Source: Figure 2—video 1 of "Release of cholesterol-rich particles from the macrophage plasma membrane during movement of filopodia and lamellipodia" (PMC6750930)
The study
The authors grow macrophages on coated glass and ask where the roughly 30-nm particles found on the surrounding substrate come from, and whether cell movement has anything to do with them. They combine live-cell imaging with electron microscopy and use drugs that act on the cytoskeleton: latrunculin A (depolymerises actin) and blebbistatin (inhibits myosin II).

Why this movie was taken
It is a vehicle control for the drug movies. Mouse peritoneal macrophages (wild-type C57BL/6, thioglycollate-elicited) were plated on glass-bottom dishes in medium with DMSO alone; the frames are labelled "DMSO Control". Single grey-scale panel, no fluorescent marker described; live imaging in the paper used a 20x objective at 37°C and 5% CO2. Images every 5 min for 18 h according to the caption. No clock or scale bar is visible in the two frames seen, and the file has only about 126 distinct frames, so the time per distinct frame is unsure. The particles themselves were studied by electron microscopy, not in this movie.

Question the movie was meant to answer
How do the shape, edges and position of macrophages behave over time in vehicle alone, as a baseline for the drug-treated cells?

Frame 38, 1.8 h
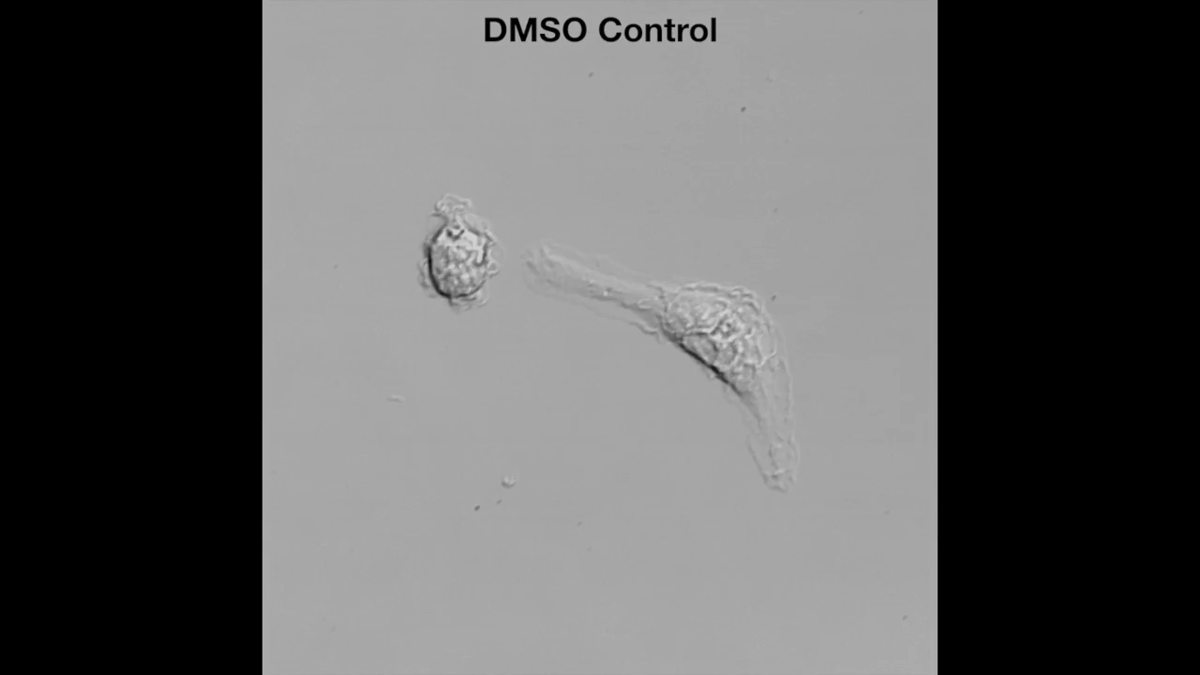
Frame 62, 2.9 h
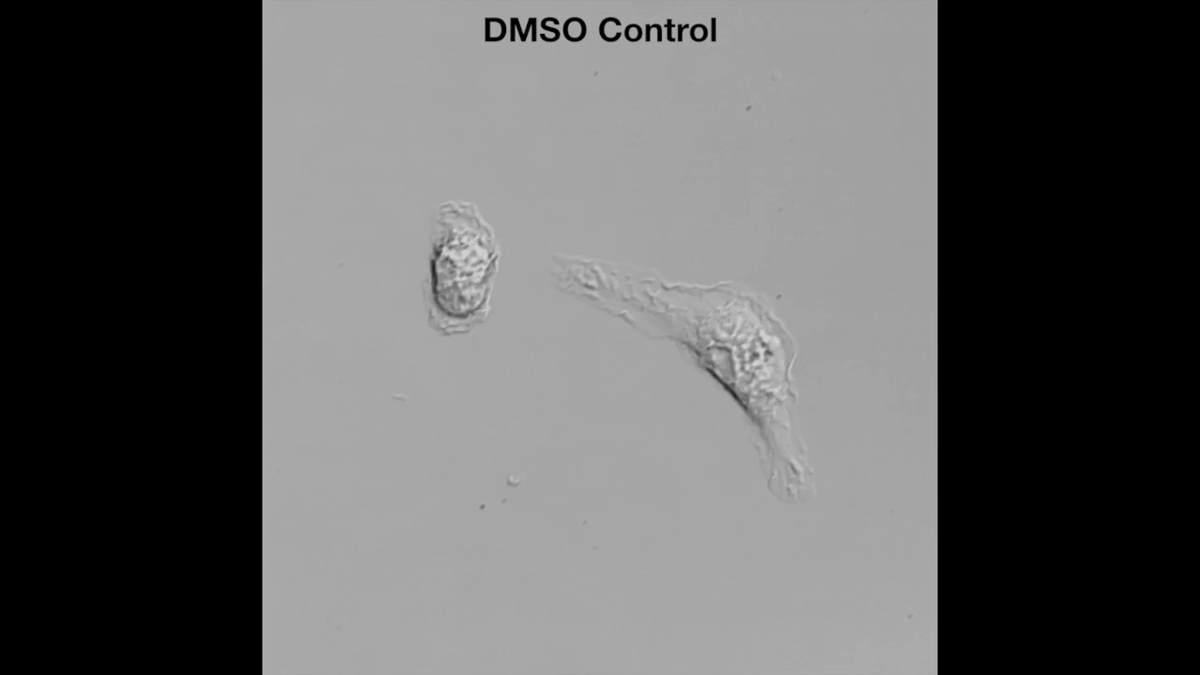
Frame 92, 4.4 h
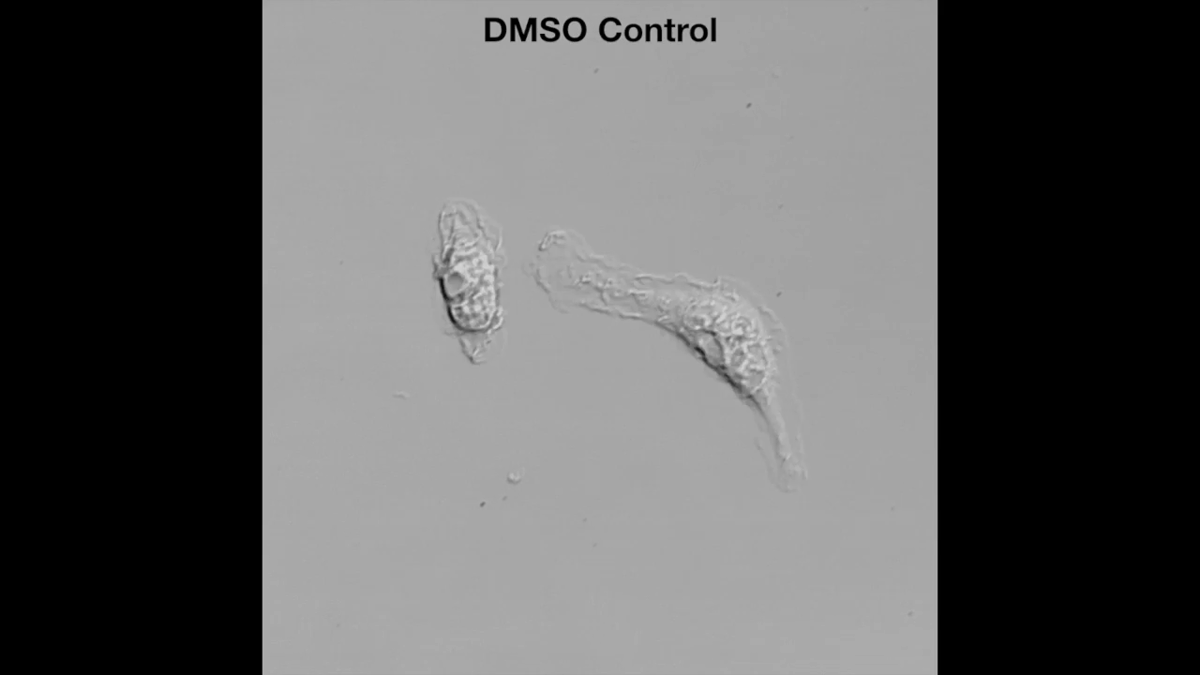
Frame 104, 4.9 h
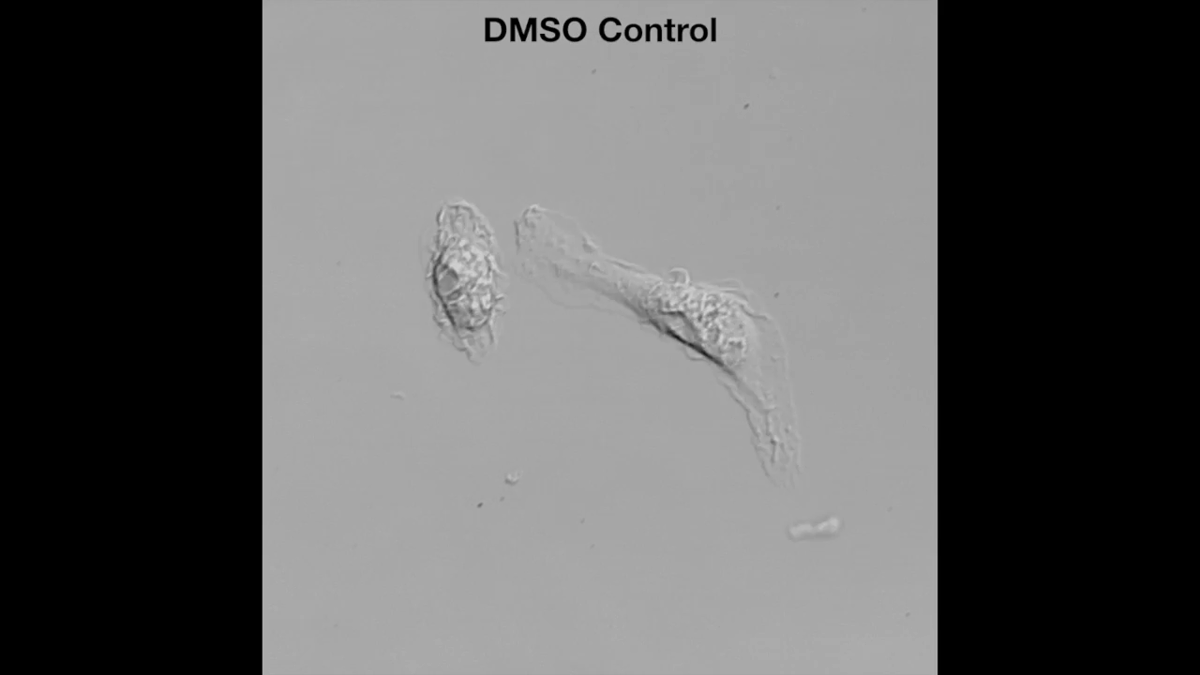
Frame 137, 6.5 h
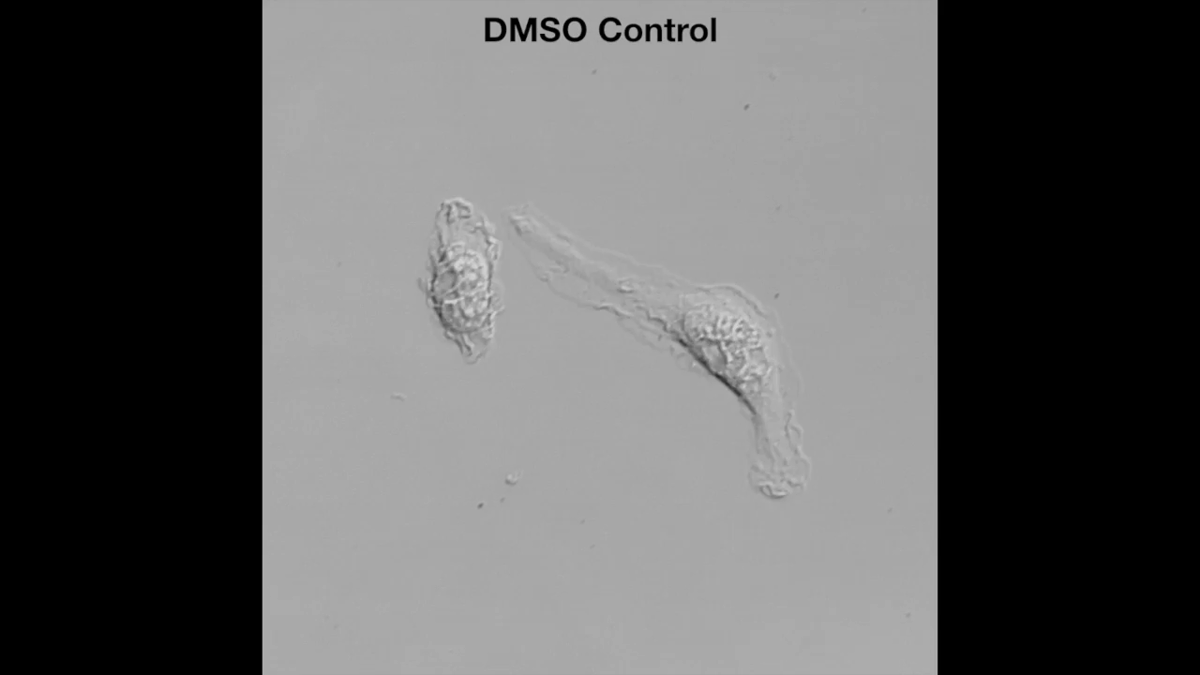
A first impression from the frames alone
Arm switches repeatedly between a broad ruffled lamella and a smooth central ridge inside a retained flat sheet. Seen: several times the ruffled arm becomes a narrow raised rod while faint flat margins remain on both sides and the tip moves little. Ruffles later return over the same footprint (for example 9.8-10.0 h to 10.2-10.5 h). Known: an ordinary retraction pulls the edge in, which is not what happens here. Inference: local actin assembly may switch off while adhesions hold, with cytoplasm collecting along a central cable, perhaps of microtubules or intermediate filaments. The leftover sheet would be very thin, firmly attached membrane. That could make these margins, as well as the trailing rear, candidate places for membrane to remain on the glass. The episodes look irregular, so I do not claim a clock.

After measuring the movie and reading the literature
Macrophage arm's ruffles stop and restart on its sheet
In one movie, one macrophage's long arm three times lost its edge ruffles, leaving a smooth ridge between faint flat margins that narrowed somewhat, and then ruffled again over much of the same ground.

The mechanism offered by the first reader (actin off, adhesions holding, cytoplasm on a cable) cannot be tested here: the movies carry no marker, and images are 5-9 min apart. What can be checked is the shape of one arm of one cell.

The appearance is real. At frames 38-41, 128-134 and 200-209 the arm is a smooth ridge with a faint edge line on either side. The lines lie 10-16 px beyond the ridge at 2-5 grey levels, where the same detector finds nothing on empty glass. Ruffle contrast at the margins drops to 3-5 from typically 7-16, and after 3 of 3 episodes it returns. Neighbouring frames are not blended, since a floating cell leaves no ghost.

Some parts need correction. In the three episodes the footprint narrows by about 12-25%, most clearly from 56 to 42-46 px, so the sheet is only partly retained. The ridge is not new each time; kymographs show it through most of the middle of the movie. Ridge and ruffle contrast are only weakly opposed (rho -0.30, not beyond circular shifts), so two states are not shown, nor a clock.

One result cuts against simple retraction too: of 17 low-ruffle images among the first 77, 8 keep a broad footprint, and ruffling does not correlate with width. Pausing of ruffles and drawing-in of the edge are therefore separable here. The most modest account is a pause in edge ruffling on a thin live lamella around a thicker core, sometimes with partial drawing-in.

The trailing arm of the same cell shows a rod with fading margins at frames 338-368 and then retracts. One arm in a second DMSO movie does likewise, weakly. No second case of reversible cycles was found; the drug movies have no arm and are no test.

The margins move with the arm and later ruffle, and vacated glass is nearly though not perfectly blank, so they look like live sheet; 30-nm particles would not be visible. Macrophage microtubules and ruffles are reported to exclude each other, which makes the cable idea plausible, not shown.

The source paper describes projection and retraction of lamellipodia and torn-off membrane, and its SEM shows thin flat sheet around ruffled regions. The passages read do not describe the alternation. Intermittent edge ruffling is known in microglia, on faster time scales. What remains is a modest example in one arm.

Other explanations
A. A distinct state: actin assembly off, adhesions holding, cytoplasm gathered on a central cable (about 15%). For: margins persist, 8 of 17 low-ruffle images stay broad, ridge contrast rises in episode 3. Against: the core exists beforehand, the footprint narrows in 3 of 3 clear episodes, ridge-ruffle relation weak (rho -0.30, not significant). Not testable without markers.

B. Margins are membrane residue or retraction fibres on glass (about 7%). For: the paper shows particles left by retracting lamellipodia; a strip vacated earlier is slightly noisier than background (SD 0.18 against 0.09 grey levels, maximum 0.6 against 0.28). Against: that is far below the margins' 2-5 grey levels, and margins move with the arm and later carry ruffles.

C. Optical halo or focus change (about 2%). Against: margin lines are irregular, 10-16 px from the ridge, while the other arm of the same cell stays ruffled and sharp in the same frames.

D. Video blending or codec ghost (under 1%). Against: no ghost of floating objects.

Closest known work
Nearest opened: PMC6705860 (passages): crawling microglia, peripheral ruffles that rise and fall at the edge (about 6 s) and dorsal actin waves (about 2 min). Same: intermittent ruffling with local active zones. Left as new: arm-long pauses of minutes, with a ridge between flat margins, in one macrophage.

PMC6750930 (source; passages): same cells; projection and retraction of lamellipodia with membrane left behind. No account of ruffle pauses beside a ridge.

PMC9866147 (passages): macrophage microtubule assemblies and F-actin accumulation in ruffles are mutually exclusive. Makes a microtubule-rich, ruffle-free arm plausible; does not show a ridge or retained sheet.

PMC4167701 (not opened; abstract opening only): local cycles of lamellipodium advance and retraction mature filopodia adhesions in fibroblasts.

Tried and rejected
Registration on a large debris window gave poor matches; replaced. Edge threshold of 1.2 gave 27-48% false detections; the before/after widths use 2.0. The correlations with width and the width autocorrelation still rest on the 1.2 threshold. Automated tip tracking failed beyond the first 30 or so images. Frame blending rejected. Periodicity: none clear. Residue on vacated glass: only a small excess over background. One literature search returned nothing relevant. A further low-ruffle stretch at frames 173-179 was measured but not inspected by eye and is not counted.

